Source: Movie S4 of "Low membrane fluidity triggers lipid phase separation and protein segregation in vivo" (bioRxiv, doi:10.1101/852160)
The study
The authors change the fatty acid composition of Escherichia coli and Bacillus subtilis membranes in growing cells and test what this does to the membrane and to the proteins in it.

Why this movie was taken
It shows single molecule tracking of ATP synthase (FOF1 with mNeonGreen, mNG, on subunit a, expressed from the chromosome) in live E. coli fabA(Ts), strain MG4. This temperature-sensitive mutant is depleted of unsaturated fatty acids at non-permissive temperatures. Four panels, labelled in the frames: top left, grown at 30°C (permissive); top right, bottom left and bottom right, shifted for 120 min to 33°C, 37°C and 40°C. Imaging was by TIRF microscopy at room temperature for all conditions, at 30 frames per second. The movie draws accumulating trajectories of at least 5 consecutive frames; the colours appear to separate individual trajectories, though this is not stated. Frame binning 2, shown at 15 frames per second; the counter gives the frame number. Scale bar 1 µm. Movie S3 is the matching wild-type movie.

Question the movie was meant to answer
How do single ATP synthase complexes move in the membrane of this mutant after growth at each temperature?

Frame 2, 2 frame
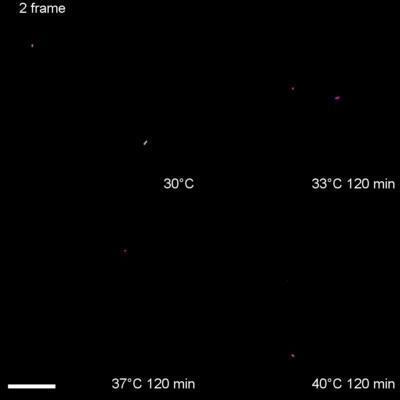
ATP synthase is a rotary enzyme in the E. coli inner membrane: protons passing between subunit a and the c-ring of FO turn a rotor that drives ATP synthesis in the cytoplasmic F1 head. Because mNG sits on subunit a, each tracked spot should report one complex drifting laterally among lipids and crowded proteins. FabA makes the cis double bond that goes into unsaturated fatty acids, whose kinked chains keep the bilayer loosely packed. In the fabA(Ts) mutant, warmer growth disables this step, and over 120 min growth and lipid turnover should leave increasingly saturated membranes. All cells are imaged at room temperature, so differences in motion should reflect the membrane each culture built rather than thermal energy during imaging. Saturated chains pack tightly, and known work on such lipids predicts slower diffusion, perhaps with gel domains that exclude or trap proteins.

Here, about 0.07 s in, only one or two complexes per condition have begun tracks. One at 30°C has moved roughly 0.1 µm, and one at 33°C shows a similar short step; those at 37°C and 40°C are still near-points. Such short steps are close to localisation error, so mobility cannot yet be ranked, and cell outlines are not yet traced.

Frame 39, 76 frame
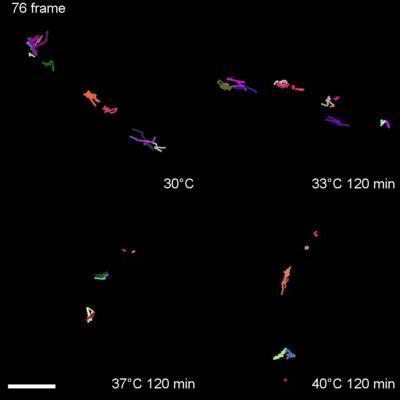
ATP synthase complexes at 30°C are wandering through the membrane in long, irregular steps, as expected where kinked unsaturated chains keep lipids loosely packed. Over about 2.5 s, several explore roughly 0.4-0.7 µm and new tracks cross earlier ones. At 33°C some complexes also travel about 0.5 µm, while others stay in compact tangles, so the membrane clearly still permits movement.

At 37°C and 40°C the behaviour is more mixed. Some complexes barely leave their starting point, and one at 40°C traces a dense path of short steps, yet tracks near mid-cell at 40°C together cover about 0.6 µm. Saturated lipids may therefore be slowing or trapping some complexes without freezing the whole membrane, probably through tightly packed domains or protein crowding. Very short tracks may instead reflect bleaching or loss from the TIRF field, so these few molecules only hint at a trend.

In each condition the tracks line up in a band, probably following the cell's long axis.

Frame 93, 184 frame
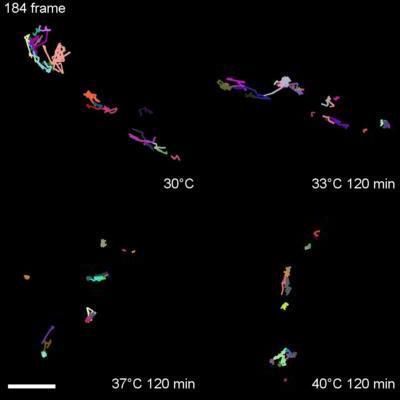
ATP synthase complexes grown at 30°C are still diffusing freely: over these 3.6 s, one sweeps back and forth across about 0.6 µm, most of it within 0.6 s, and another later covers a similar distance just as quickly. At 37°C and 40°C, most new complexes instead retrace patches of about 0.1-0.2 µm. One at 37°C is followed for about 0.8 s without leaving a spot of 0.15 µm, so early bleaching alone cannot explain such compactness. Tightly packed saturated lipids, or protein-crowded regions between them, are probably confining these complexes. Confinement is not universal, as a late complex at 37°C crosses roughly 0.4 µm within about 0.15 s, suggesting that fluid membrane persists.

At 33°C, one complex appears to travel about 0.5 µm within roughly 0.15 s and then linger for about a second in a dense knot that other complexes had already begun to trace. It may have entered a trapping region, unless the tracker joined a fast molecule to a slow one. Tracks at 37°C no longer fit the single band I described earlier, and may come from more than one cell.

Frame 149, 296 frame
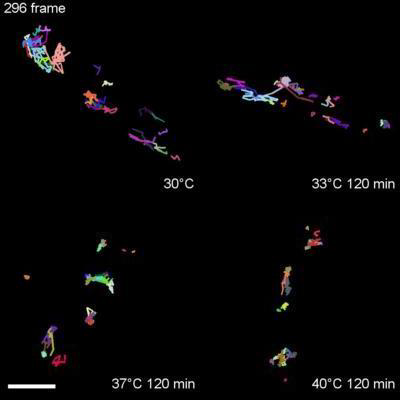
ATP synthase complexes at 40°C keep returning to the same few membrane patches. Over these 3.7 s, several tracks in succession pile up within about 0.4 µm near one end of the tracked band and others refill the patch at the other end, while the middle gains only one tiny track. Repeated occupancy fits lasting islands, probably protein-rich fluid areas bounded by tightly packed saturated lipids. Alternatively, a single slow complex may be tracked again after blinking, and with so few molecules the quiet stretches may simply be unsampled.

At 37°C, tracks also keep building up one patch, now about 0.6 µm long, but one complex elsewhere covers roughly 0.5 µm within about 0.2 s, so confinement remains partial.

At 33°C the membrane still permits fast travel: one complex shuttles over about 0.7 µm in roughly 0.9 s. Another runs about 0.8 µm in some 0.2 s, starting in membrane beyond the dense knot and ending in it. This is the second fast arrival there, which fits a local trap within connected membrane, although the track ends too soon to show capture. Complexes at 30°C continue to spread through overlapping areas, with a few new short tracks.

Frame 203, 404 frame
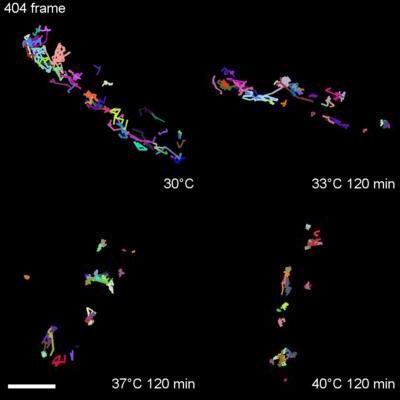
ATP synthase complexes at 30°C are now tracked along nearly the whole length of the band, about 4 µm, filling gaps that were empty 3.6 s ago. Several cover roughly 0.5 µm within 0.6 s, so the membrane there appears to pose few long-lived barriers. Those earlier gaps probably reflected sparse sampling, since few complexes are visible at once.

At 40°C the new complexes stay within about 0.1-0.2 µm. One patch, to the side of the main band, refills several times without spreading, as expected for a complex held in stiff, saturated lipid or a protein-crowded pocket. Another confined complex appears in a formerly empty stretch of the band, so that stretch does contain ATP synthase, and slow motion is not limited to the patches seen earlier. At 37°C additions are likewise few and short.

At 33°C some complexes still cover about 0.4 µm, while others tangle near the band's end and the knot, suggesting mixed mobility.

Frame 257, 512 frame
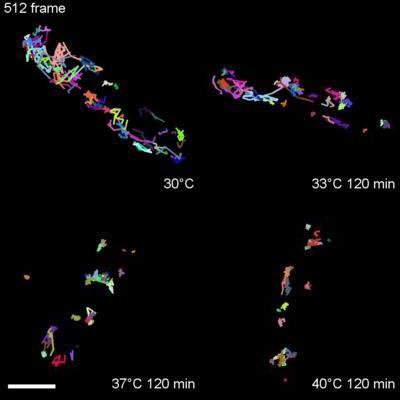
ATP synthase complexes at 30°C move far both along and across the cell, as expected in membrane with few lasting barriers. One runs about 1 µm along the cell's side within only about 0.3 s, fast enough that the tracker may have joined two molecules. Another later zigzags about 0.6 µm across the width in 0.2 s, linking that side to the main band; its straight back-and-forth legs could also be the tracker switching between two neighbours. Others make patches of only about 0.2-0.3 µm, so compact tracks alone do not prove stiff lipid.

At 33°C one complex loops over about 0.3-0.4 µm, while additions near the other end stay compact. At 37°C one spot of about 0.2 µm is worked over for about 1.5 s, by one slow complex or by successive detections of it, again suggesting confinement.

At 40°C almost nothing is added except tiny tracks. Trapped complexes may have bleached without replacement from outside the TIRF field, whereas mobile ones at 30°C keep arriving. A smaller pool of fluorescent molecules, or chance among so few, would look similar.

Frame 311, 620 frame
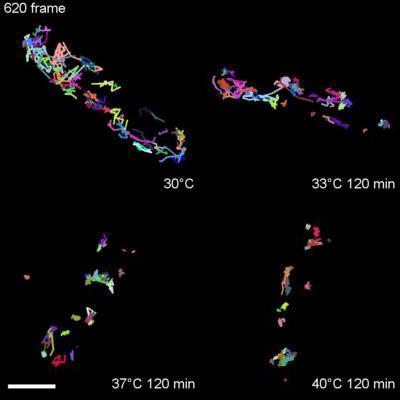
ATP synthase complexes at 30°C keep crossing open membrane, now around the rounded end of the cell. After about 2.4 s with almost no additions, several tracks appear within 1.2 s. One complex moves about 0.4 µm along that end, another about 0.6 µm past it within 0.2 s, and a third covers about 0.6 µm along the cell's side within 0.3 s. The curved pole thus appears to be no strong barrier to diffusion in this membrane.

At 40°C, new tracks stay within about 0.2-0.3 µm and add to the patches at the two ends of the band, while the patch off to the side stays silent. This renewal weakens my suggestion that trapped complexes had bleached without replacement; the pause was probably sparse sampling, as also seen at 30°C. Recovery of the same molecules from dark states remains possible.

At 37°C, one complex lingers within about 0.2 µm for over a second, consistent with confinement. At 33°C, one track spans about 0.4-0.5 µm while others stay compact, so mobility remains mixed.

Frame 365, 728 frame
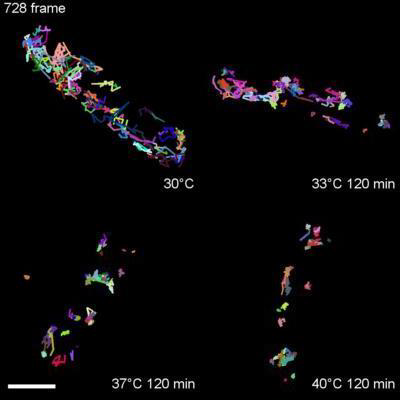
ATP synthase complexes at 30°C keep mixing through membrane already explored by others, as expected if kinked lipid chains leave few lasting barriers. Within 0.6 s, one covers about 0.8 µm obliquely across mid-cell, unless the tracker joined two molecules, while another loops over about 0.3-0.4 µm inside the rounded end. Later, several complexes cross the same crowded stretch in quick succession, so heavy overlap there does not imply trapping.

At 33°C, one complex that had been wandering in the main band moves about 0.4-0.5 µm to the edge of the dense knot, which supports a local trap within connected membrane. Other additions are compact.

At 37°C, new tracks span only about 0.1-0.2 µm. At 40°C, most additions are equally small, but one complex moves about 0.3 µm along a nearly straight path within 0.2 s, starting in empty membrane and ending at an older compact patch. Some fluid lipid therefore probably survives between stiffer or crowded regions and still delivers complexes to them, although a single short track cannot show capture.

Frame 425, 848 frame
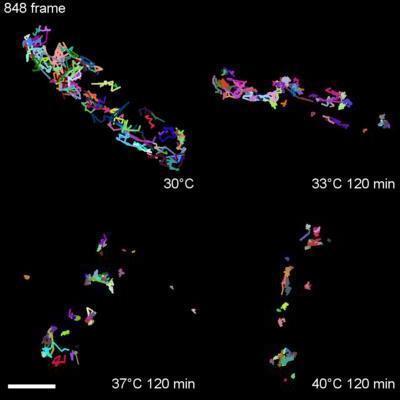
ATP synthase complexes at 37°C can still switch between travelling and lingering. One track extends roughly 0.5 µm within about 0.2 s, then fills a patch of about 0.2-0.3 µm over the next 0.5 s. The patch overlies a spot where an earlier complex was also confined. If this is one molecule, as the continuous track suggests, it probably crossed a remaining fluid stretch and was then slowed by tightly packed lipid or crowded proteins. This is more direct evidence of transient confinement than separate compact tracks, though linking a fast molecule to a slow resident would mimic it. Two tiny isolated tracks more than 1 µm from the others may belong to another cell or be false detections, so they say little about this membrane.

At 30°C, complexes keep roaming early in these 4 s: one covers about 0.7 µm along the cell's side within roughly 0.5 s, and others cross near mid-cell and the rounded end. Few tracks follow. At 33°C, the main addition curves about 0.3-0.4 µm near the band's end. At 40°C, only one tiny track appears, too little to test whether the patches hold their complexes.

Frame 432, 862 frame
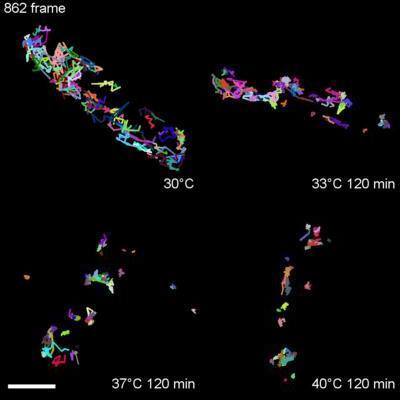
ATP synthase at 33°C is still able to move in small excursions. Near the band's end, one complex works over a patch of about 0.2 µm for most of this 0.5 s, then extends it by roughly 0.1 µm in the last 0.07 s. Ordinary diffusion, perhaps with localisation error, explains such a step, so it need not mark release from a trap.

At 37°C, a new compact track of about 0.15 µm builds over one of the two isolated spots. Repeated detection there makes my false-detection explanation less likely for that spot and suggests a slow complex, perhaps in a neighbouring cell, or the same molecule tracked again after blinking.

No clear new movement appears at 30°C or 40°C, which over so short a time says nothing about mobility. The accumulated tracks still show wide exploration at 30°C, mixed mobility at 33°C, and mostly confined complexes at 37°C and 40°C, consistent with saturated lipids restricting diffusion.

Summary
ATP synthase sits in the E. coli inner membrane, where proton flow through FO turns the rotor that drives ATP synthesis in F1. Each complex also diffuses laterally, at a rate set by lipid packing and protein crowding. Losing FabA function should leave fewer kinked unsaturated chains and a stiffer membrane.

At frame 2 (0.07 s), tracks were too short to compare. By frame 184 (6 s), complexes at 30°C swept across about 0.6 µm, while many at 37°C and 40°C retraced 0.1-0.2 µm patches. Complexes at 33°C did both. By frame 512 (17 s), tracks at 30°C joined into a band over 4 µm long, reaching the cell's sides and end. Tracks at 40°C remained separate islands, some refilled repeatedly until frame 728 (24 s). Confinement was incomplete: a complex at 40°C moved about 0.3 µm to the edge of a compact patch before frame 728, and one at 37°C travelled about 0.5 µm in 0.2 s before lingering (by frame 848, 28 s). The pattern held to frame 862 (29 s).

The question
The movie answers it for these cells. ATP synthase roams widely after growth at 30°C, moves in mixed fashion after 33°C, and is mostly confined, with occasional longer runs, after 37°C and 40°C (frames 184, 512, 728 and 862). Approximate median track spans are 0.30, 0.22, 0.14 and 0.15 µm from 30°C to 40°C. In the wild-type Movie S3 they are 0.34, 0.35, 0.27 and 0.30 µm, and tracks at 40°C still cover the whole cell, so heat alone does not explain the loss of mobility. Lost FabA function, hence saturated lipid, is the likely cause, though lipids are not imaged here. In other work, depleting FabA also slowed and clustered the membrane-bound MreB machinery (PMC7719821). Each panel shows one or a few cells, overlapping tracks blur the spans, and the five-frame minimum may drop fast molecules. I cannot rank 37°C against 40°C or obtain diffusion coefficients by eye.

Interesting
1. Complexes at 40°C repeatedly occupy the same patches (frames 184-728). These could be protein-rich fluid areas between gel lipids, or one blinking molecule. In normal E. coli, respiratory complexes and ATP synthase also lie in patches, but these are mobile (PMC4082705), so slow motion is the more telling sign. In Movie S2 the mutant's ATP synthase signal also turns patchy on the 40°C slide, so cooling may not be needed. Confidence is moderate for the reoccupation, low for the cause. Two-colour imaging with a fluid-phase dye, plus tracking at growth temperature, would test it.

2. Fast runs end at compact spots: at 33°C in or beside a dense knot (by frames 184, 296 and 728), at 40°C (by 728) and at 37°C (by 848). This could mean transient trapping within connected membrane. Confidence is low, because joining a fast molecule to a slow resident would mimic it and most tracks end on arrival. Sparser labelling and state-switching analysis against simulated Brownian tracks would test it.

3. Far fewer tracks accumulate at 37°C and 40°C (frames 512 and 862), which does not happen in wild type. Slow exchange into the TIRF field or fewer complexes could explain this. Movie S2 favours fewer per membrane area, since the signal dims more at 40°C than at 30°C while the cells keep their length, although repeated exposure also bleaches it. Confidence is high for the counts shown, low for the cause. Counting subunit a per cell and FRAP would separate abundance from exchange.

